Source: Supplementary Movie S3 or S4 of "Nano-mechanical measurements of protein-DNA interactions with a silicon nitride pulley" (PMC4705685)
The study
The authors build a single-molecule device, with no cells. One end of a λ phage DNA molecule (48.5 kb) is attached to the outside of a square glass capillary, the other to a 1 µm magnetic bead. A magnet stretches the DNA, and a 55 nm thick silicon nitride blade on a silicon sliver is used to probe it.

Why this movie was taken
It appears to show the device in operation. In scans, the blade is held fixed while a piezo stage moves the capillary along the y-axis, typically 12–14 µm at 1 µm/s. Imaging is transmitted light on an inverted microscope, in grey, with no fluorescent marker; DNA is not labelled. Single panel; no structures are labelled. The clock runs from 0.0 to 35.9 s over 360 frames (about 0.1 s each). Scale bar 50 µm. Whether any DNA-binding protein was added is not stated.

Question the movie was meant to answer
How do the capillary and the tethered beads move relative to the blade during scanning?

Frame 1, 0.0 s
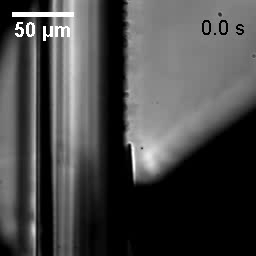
The system is a single DNA molecule made into a mechanical track. One end of a λ DNA is fixed to the outer glass wall of the capillary, and the other end carries a 1 µm magnetic bead. A magnet pulls on the bead, and the DNA resists like an entropic spring because stretching removes its thermal coiling. At full length, 48.5 kb is about 16.5 µm, so a tethered bead can sit no farther than roughly that from its anchor. The DNA is unlabelled and too thin to see, so bead position has to report its extension.

The thin silicon nitride blade, carried on the silicon sliver (the dark wedge), will probe the molecule as the capillary moves past it. The scan length of 12–14 µm covers most of a stretched λ DNA, so the blade is probably meant to pass along much of the molecule. A bound protein could then act as an obstacle, though none is known to be present.

The blade is already close to the capillary, its bright edge only a few micrometres from the wall. One bead just beyond it lies about 13 µm from the wall, as expected for a magnet-stretched tether whose DNA would pass near the blade's upper end; one frame cannot prove attachment. The DNA need not cross straight: a slanted tether would be longer than this distance. The ragged fringe along the wall is probably beads stuck or held close to the glass.

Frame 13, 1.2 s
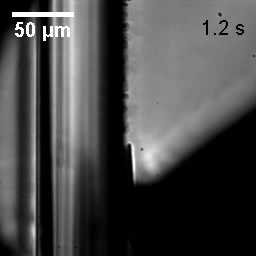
The capillary has begun to carry its anchored tethers past the fixed blade. The bead beyond the blade shifts about 0.8 µm along the wall, toward the silicon sliver, and the wall fringe advances about 0.9 µm the same way. The bead stays about 13 µm from the glass, so magnetic pull and DNA elasticity are probably still balanced, with no sign of the molecule detaching or recoiling. This matched drift is the first evidence that the bead is tethered to this wall.

Thermal motion contributes little. The bead's jitter is only about 0.1 µm or less, far below the sideways wander of several hundred nanometres that I would expect for a tether under a few tenths of a piconewton. The DNA is therefore probably held at a higher tension than that, although video compression may hide some of the jitter.

The gap between wall and blade does not visibly change, so the motion runs along the wall. Nothing yet shows that the blade touches DNA.

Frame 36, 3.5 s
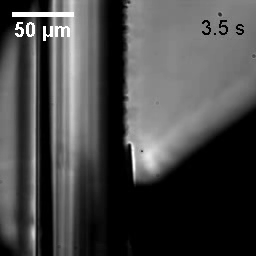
The DNA-linked bead first rides with the capillary and then stops, which suggests that its DNA has met the blade. Until about 2.6 s the bead keeps pace with the wall fringe toward the silicon sliver, at roughly 0.9 µm/s, near the stated 1 µm/s. After that the fringe moves on while the bead stays almost where it is. Over the interval the wall travels about 2.1 µm and the bead only about 1.5 µm. Blade and sliver stay put.

By my estimate, water drag on a bead at this speed is only about 0.01 pN, far below the magnetic pull, so a free tether should follow its anchor with little lag. The abrupt stop therefore needs something to hold the strand or the bead. The likeliest holder is the blade: the anchor-side DNA moves on, while the bead side keeps the direction set by the magnet.

The bead is still about 13–14 µm from the glass and shows no pull toward the blade yet. A bead that stuck to a fixed surface at that moment would look the same, so contact remains unproven.

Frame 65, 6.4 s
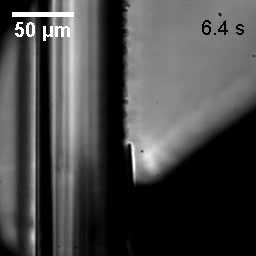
Something still holds the tether or the bead while the capillary moves on. The wall fringe advances about 2.7 µm farther toward the silicon sliver at a steady 0.9 µm/s, and the bead stays beside the fixed blade, about 11.4 µm from its upper end, shifting by little more than 0.1 µm. It followed this wall earlier, so it is tethered to it, and water drag is too weak to explain the stop.

The likeliest cause is still DNA bent at the blade. If the tether slants, its anchor reaches contact before it is level with the blade's upper end. The wall-side strand then swings through its shortest crossing, where anchor motion along the wall barely changes its length, so the bead should hardly move. The bead's slight outward drift, to its farthest point at about 5 s, fits that picture.

A bead newly stuck to a fixed surface would also stay still; a later pull toward the blade, as the anchor moves away, would favour DNA contact.

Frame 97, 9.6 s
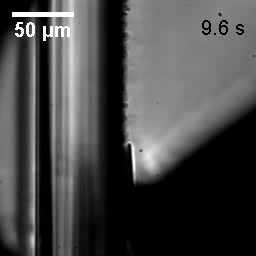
The DNA is now being drawn across the blade and is pulling its bead inward, against the magnet. While the wall fringe travels another 3 µm toward the silicon sliver, the bead moves about 1 µm closer to the blade and slightly backward, against the capillary's motion. That path points roughly at the blade's upper end, as expected if the molecule is hooked near there. The anchor side of the DNA lengthens as it tilts, so DNA must slide past the edge and the bead side shortens.

This is the pull that the last note asked for, and it weakens the idea of a bead stuck to a fixed surface. The shift is steady and about ten times the bead's jitter, so thermal wandering is an unlikely cause, though contact remains inferred. By my estimate, 1 µm corresponds to at least 3 kb of DNA passing the blade, and more if the strand is slack or runs partly out of the image plane. No jump reveals a protein obstacle.

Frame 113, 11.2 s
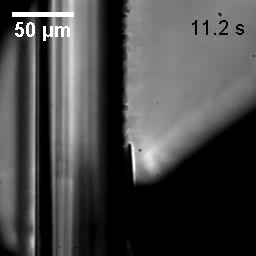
The DNA is still sliding across the blade and reeling its bead in. The wall fringe advances about 1.5 µm toward the silicon sliver, at the same steady speed, and the bead closes on the blade's upper end by 0.9 µm, again slightly against the capillary's motion. This is about 60% of the anchor's travel, against roughly a third over the previous interval.

Such a rise fits a strand bent around a fixed edge: as the wall-side segment tilts further, each micrometre of stage travel lengthens it more, and the bead side must give up that length. A bead stuck to a fixed surface would not move this way.

By my estimate, about another 3 kb has crossed the edge. The approach is gradual, with no stall or jump. The magnetic pull probably stays nearly constant over such short distances, so the bead reports mainly how much DNA has passed. Friction at the edge would raise tension on the wall side, but this view cannot measure it.

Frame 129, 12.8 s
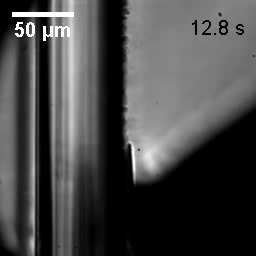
The magnet-stretched DNA keeps sliding over the blade, and the magnetic pull still holds the bead side straight as it shortens. The wall fringe moves about 1.5 µm farther toward the silicon sliver, and the bead gradually comes about 1 µm closer to the blade's upper end, leaving roughly 8.3 µm between them. The bead therefore takes up about two thirds of the anchor's travel, a little more than before. That fits a wall-side segment that is still tilting and approaching the direction of stage motion.

By my estimate, another 3 kb has crossed, making about 10 kb since the bead began to move inward. The smooth approach gives no sign of an obstacle or a break; a severed strand would have let the magnet carry the bead away.

When the stage reverses, a freely sliding DNA should let the bead move back out along the same path, whereas DNA stuck to the blade should not.

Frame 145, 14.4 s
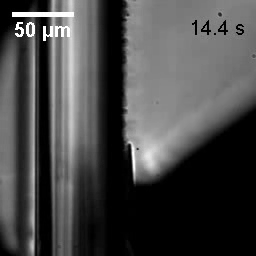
The DNA is still sliding over the blade and hauling its bead in. The wall fringe moves on by another 1.5 µm toward the silicon sliver, and the bead steadily closes on the blade's upper end by about 1 µm, to roughly 7.3 µm. The stage has not reversed, so whether the DNA can slide back out remains untested.

The bead now takes up about 70% of the anchor's travel, as expected once the wall-side DNA lies closer to the scan direction. Since the inward pull began, the bead has come in about 4 µm for roughly 7 µm of anchor travel. That shortfall probably reflects mainly the early, inefficient tilting. A pull partly out of the image plane would also shorten the bead's apparent path, and friction at the edge could be stretching the wall-side DNA beyond the bead-side extension.

By my estimate, about 3 kb more has crossed. No stall or jump suggests an obstacle, and the bead shows no outward escape that would signal breakage.

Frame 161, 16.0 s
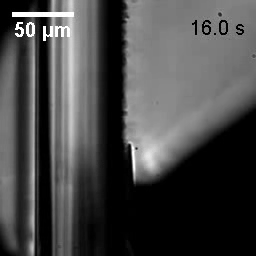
The DNA goes on sliding over the blade, and its middle has probably already passed the edge. The bead has crept in by roughly another 1.2 µm, to about 6 µm from the blade's upper end, while the wall fringe moves about 1.5 µm farther toward the silicon sliver. The bead now takes up nearly 80% of the anchor's travel. Since the magnet sets the pull on the bead side, that segment should keep its stretch. At about 3 kb per µm for a nearly straight strand, some 18–20 kb remains between blade and bead, with the rest on the wall side; an unseen slant in depth makes this rough.

The bead's gradual approach shows no stall, jump or outward escape, so nothing indicates an obstacle or breakage, although a pause of a tenth or two of a micrometre would be hidden. The capillary has now travelled about 15 µm since the start, slightly beyond the stated typical stroke, but no reversal is visible, so free backward sliding is still untested.

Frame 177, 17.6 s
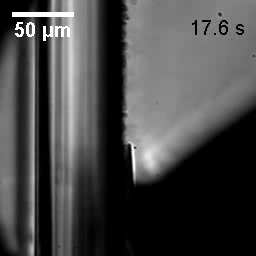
The DNA is still sliding over the blade and pulling its bead in, with no sign yet of the return stroke. The bead creeps about 1.2 µm closer to the blade's upper end, to roughly 5 µm, while the wall fringe advances about 1.5 µm toward the silicon sliver. The approach is gradual and follows the same slanted line as before, so no obstacle or breakage is evident.

The length budget now constrains the tension. The bead was farthest out at about 5 s, when the wall-side strand was probably at its shortest, and the anchor has since travelled nearly 12 µm along the wall. Adding the 5 µm between blade and bead already gives about 16.5 µm, the full contour length of λ DNA. The strand must therefore be nearly straight along its whole length, which implies a tension of probably a few piconewtons or more, and close to 3 kb per µm. On that scale roughly 15 kb is left on the bead side. Depth and the exact contact point are uncertain by a micrometre or so, too much for mapping position along the molecule.

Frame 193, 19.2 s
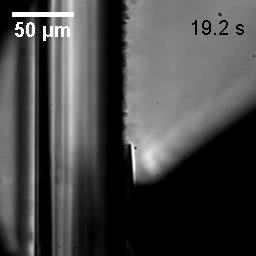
The capillary has turned around, and the DNA already slides back over the blade. The wall fringe advances to its farthest point at about 18.1 s, some 17 µm from its start, and reverses at once, retreating about 1 µm from there. The bead mirrors it: it comes in to about 4.6 µm from the blade's upper end, then backs out to about 5.4 µm. Little net displacement over the interval would hide this turn.

Bead and wall reverse within one or two tenths of a second of each other, which supports the idea that anchor travel drives the bead through the DNA. As the anchor returns, the wall-side strand needs less length, and the magnet draws the freed length across the edge.

This is the first evidence for sliding over sticking: DNA gripped by the blade would have kept the bead in place. It also argues for low friction, because a gripped strand would first have to lose its extra wall-side tension before the bead moved. The retreat is too small and gradual for an escape after breakage.

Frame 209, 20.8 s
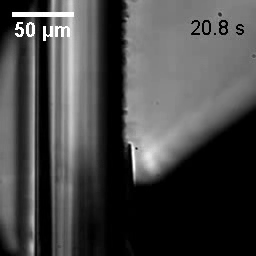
The DNA keeps sliding back over the blade on the return stroke. The wall fringe moves about 1.4 µm away from the silicon sliver, at the same speed as on the way in, and the bead backs out by about 1 µm along its incoming line, to about 6.5 µm from the blade's upper end. As the anchor returns, the magnet takes up the DNA it frees.

The retreat is about ten times the bead's jitter and continues steadily, so it confirms sliding over sticking. The bead recovers about three quarters of the anchor's travel, close to its share just before the turnaround, so the same geometry seems to run in reverse. So gradual a retreat does not look like an escape after breakage. Friction could delay the bead after the turnaround, but it sits within about 0.1 µm of its inward position for the same wall position, so any such lag is small.

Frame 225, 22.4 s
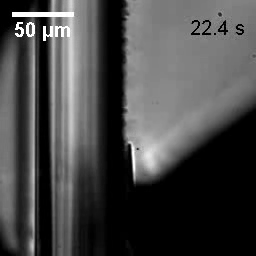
The DNA continues to slide back over the blade, and the magnet takes up the length the returning anchor releases. The bead backs out by another 1 µm, to about 7.5 µm from the blade's upper end, on the same slanted line it followed inward. The wall fringe moves about 1.4 µm farther from the silicon sliver.

The molecule is therefore probably bent around the edge but free to run both ways. The bead has regained nearly 3 µm since the turnaround for roughly 4 µm of anchor return, close to the inward ratio, so friction seems to cause little lag, although one of about 0.1 µm would be hidden.

The retreat is gradual, which argues against breakage, and no stall suggests an obstacle on the DNA.

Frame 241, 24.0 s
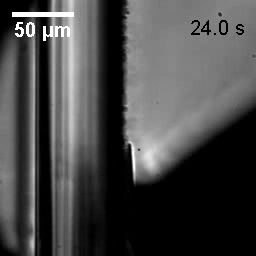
The DNA keeps running back over the blade, and the magnet draws the freed length out to the bead side. The wall fringe moves about 1.5 µm farther from the silicon sliver, and the bead backs out by about 1 µm along the same slanted line, to about 8.5 µm from the blade's upper end.

The bead recovers a little over two thirds of the anchor's travel, similar to its share at this distance on the way in. The anchor has come back about 5 µm in all, and the bead is within about 0.1 µm of where the inward stroke had it at the same anchor position. The path therefore looks reversible, suggesting little edge friction and an intact molecule.

No stall or jump points to a bound obstacle. Release from the blade, when the bead should again follow the wall, has not yet occurred.

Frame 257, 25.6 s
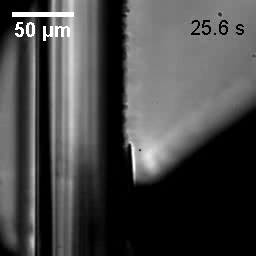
The DNA keeps sliding back over the blade under the magnet's pull. The bead backs out by about 0.9 µm along the same slanted line, to roughly 9.5 µm from the blade's upper end, while the wall fringe moves about 1.5 µm farther from the silicon sliver. The bead's share of the travel has slipped below two thirds, as expected while the wall-side strand swings back toward a steeper crossing.

The return path now offers a better friction test. Going out, edge friction would oppose the magnet and leave the wall-side DNA slacker than the bead side, so the bead should sit closer to the blade than it did on the way in at the same anchor position. No such lag is visible: the two positions agree to within about 0.1 µm. Friction is therefore probably small. Silicon nitride is usually negatively charged at neutral pH and expected to repel negative molecules [PMC4735043], so it may repel the DNA backbone, but buffer and coating are unknown here.

The smooth retreat shows no obstacle or breakage, and no clear release from the blade.

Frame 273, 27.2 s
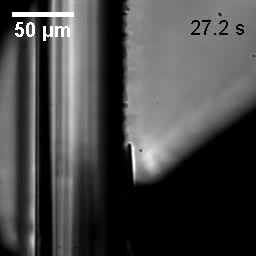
The DNA is still running back over the blade, and most of the length hauled across has now returned to the bead side. The bead backs out by another 0.8 µm along its slanted line, to about 10.2 µm from the blade's upper end, as the wall fringe moves about 1.5 µm farther from the silicon sliver. The bead's share of the anchor's travel has dropped to about half. That is the expected decline as the wall-side strand nears its shortest crossing, where each micrometre of return frees less DNA.

Bulk flow is an unlikely cause of the retreat, because it would not reverse in step with the wall or hold the bead to one line. The bead lies within about 0.1 µm of its inward position at the same anchor position, with no stall or jump to suggest a bound obstacle.

The bead continues outward, without following the wall, so the DNA is probably still bent around the edge. As it straightens, outward motion should fade, and a freed bead should move with the wall.

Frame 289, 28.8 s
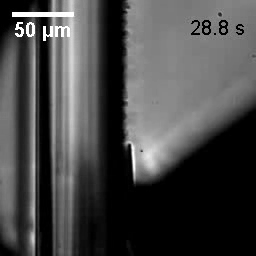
The DNA is still sliding back over the blade, but each micrometre of anchor travel now returns less of it. The bead backs out by about 0.7 µm, to roughly 11 µm from the blade's upper end, while the wall fringe moves about 1.5 µm farther from the silicon sliver. The bead also edges slightly toward the sliver, opposite to the wall's motion. A freed bead would travel with its anchor, so the DNA is probably still bent around the edge, with the magnet drawing the released strand outward.

The outward motion is clearly fading: the bead takes up less than half of the anchor's travel, down from about three quarters just after the turnaround. This gradual loss is what a strand swinging toward its shortest crossing should give. The steady retreat shows no stall or jump that would suggest a bound obstacle. Having recovered nearly its full reach without escaping, the tether is probably intact after a pass in each direction. Release from the blade should come soon if the stage keeps going.

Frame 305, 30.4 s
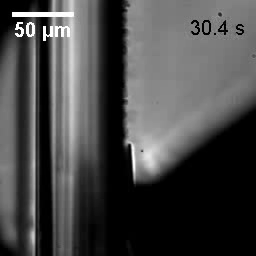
The wall-side DNA is probably near its shortest crossing, so the returning anchor now releases little length to the bead side. The wall fringe moves about another 1.5 µm away from the silicon sliver, but the bead backs out by only about 0.3 µm, to roughly 11.2 µm from the blade's upper end. When the wall-side strand crosses the gap almost directly, anchor motion along the wall barely changes its length. The inward stroke began in the same way, with the anchor advancing while the bead hardly moved.

The slowing has been progressive over several seconds and exceeds the bead's jitter of less than 0.1 µm, so it is real. A sudden snag on the blade would not give such a smooth decline. The bead has not yet joined the wall's motion, so release has not happened; a freed tether should soon follow its anchor.

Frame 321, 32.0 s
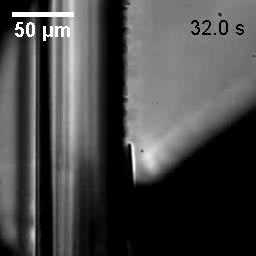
The DNA is probably at its shortest crossing between wall and blade, so the bead stands still although its anchor does not. The wall fringe keeps moving away from the silicon sliver at a steady 0.9 µm/s, about 1.4 µm over the interval, while the bead shifts by only about 0.1 µm and reaches its farthest distance, about 11.4 µm from the blade's upper end.

A freed bead would have moved with the wall, so the DNA is still held at the blade. The same plateau appeared on the inward stroke around 5 s, at nearly the same wall position. There, too, the anchor was probably passing level with the edge, where motion along the wall hardly changes the length of the wall-side strand. That match makes a new snag unnecessary.

The bead has recovered its full reach without outward escape, which suggests that the DNA and its attachments survived a pass in each direction.

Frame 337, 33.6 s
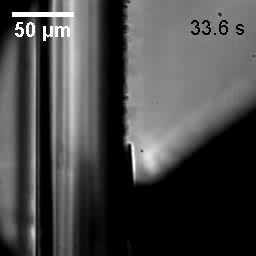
The DNA-linked bead is still held at the blade, and the wall-side strand has probably swung past its shortest crossing. The wall fringe moves about 1.5 µm farther from the silicon sliver at its steady speed, while the bead does not follow and comes in slightly, by about 0.3 µm, to roughly 11.1 µm from the blade's upper end.

That small inward shift is what a still-bent strand should show once the anchor moves beyond the edge: the wall-side segment lengthens again and takes a little DNA back from the bead side. It mirrors the slight outward drift seen just after the bead first stopped. A freely hanging tether would instead have carried its bead along the wall.

The bend should vanish when anchor, blade edge and bead line up along the magnet's slanted pull. On the inward stroke the bead stopped with the wall about 2.3 µm from its start; the wall is now about 2.8 µm from there, so release should be near.

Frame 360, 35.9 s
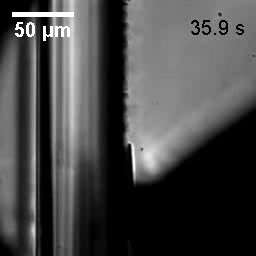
The DNA has probably come free of the blade, because the bead now follows the capillary again. It stays put until about 34.2 s, then moves with the wall fringe, away from the silicon sliver, at the same 0.9 µm/s. Over the interval the wall travels about 2 µm and the bead about 1.5 µm, the difference being the brief wait before release. The bead keeps a distance of about 13 µm from the glass.

Release comes with the wall about 2.3 µm from its starting position, almost exactly where the bead stopped on the inward stroke. Such symmetry fits a straight, slanted strand meeting and leaving the same edge. The absence of a jump fits too, since the strand has no bend left to release at that moment. Friction or sticking at the edge would have delayed release, and no delay is visible.

Bead and wall end within about 1 µm of where they began. The recovered reach suggests an intact DNA, with no obstacle detected.

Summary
A magnet stretches one λ DNA between a moving glass wall and a bead, so bead position reports how the molecule meets the fixed blade. Bead and wall moved together until about 2.6 s, when the bead stopped while the wall kept moving toward the sliver. The bead held nearly still until about 6.5 s and was then drawn in toward the blade's upper end, taking up a growing share of the wall's travel. This fits DNA bent around the edge, sliding across as its wall-side segment lengthened. The wall reversed at 18.1 s without a pause, with the bead about 4.6 µm from the blade tip, and the bead backed out along the same line. It reached full distance at about 32 s with the wall still moving, then followed the wall again from about 34.2 s, suggesting release.

Wall and bead end within about 1 µm of their starting positions. The tether probably survived the cycle, and no stall or jump indicated a bound obstacle. DNA contact is inferred because the molecule is unseen, but the paper's own animated scheme shows the same sequence: a slanted tether hooks on the blade tip and draws its bead in along the slant.

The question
The movie answers this clearly for the capillary and one bead. Blade and sliver stay fixed. The capillary moves along its wall toward the sliver by about 17 µm until 18.1 s, then returns, at a steady 0.9 µm/s both ways. The bead moves with the wall when free. While its DNA probably crosses the blade, it moves on a line about 27° from the wall's perpendicular, coming in from roughly 11.4 to 4.6 µm from the blade tip and back out. Contact at 2.6 s and release at 34.2 s occur at the same wall position, about 2.3 µm from the start. Whatever makes up the fringe close to the glass simply rides with the wall. The movie answers nothing directly about force, DNA contact or protein position.

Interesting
1. *The DNA is probably stretched nearly straight.* At the turnaround the anchor is about 12 µm past its closest point to the blade tip and the bead 4.6 µm beyond the tip. Together that is about the full 16.5 µm contour, implying probably a few piconewtons or more and close to 3 kb per µm. The bead's small jitter, below 0.1 µm, agrees, though video compression may reduce it. Moderately sure, as depth and contact point are uncertain by a micrometre or so. Uncompressed recordings of sideways bead fluctuations could calibrate it.

2. *DNA slides over the blade with little visible friction.* The inward and outward positions match within about 0.1 µm at the same wall position, and the bead reverses with the wall. Charge repulsion could contribute: a DNA loop slid along λ DNA without detectable friction, which was attributed to backbone repulsion [PMC3670887], and silicon nitride is usually negative at neutral pH [PMC4735043]. Confident of the reversibility, not of the cause. Vary salt and speed, and measure the lag after reversal.

3. *Only one bead stands clear of the glass.* The fringe may be beads that are adsorbed or held by several DNAs, which would limit usable tethers. This is a guess, because they blur into the wall. Change the magnet direction, count the beads that swing, and cut DNA with nuclease to see which leave.

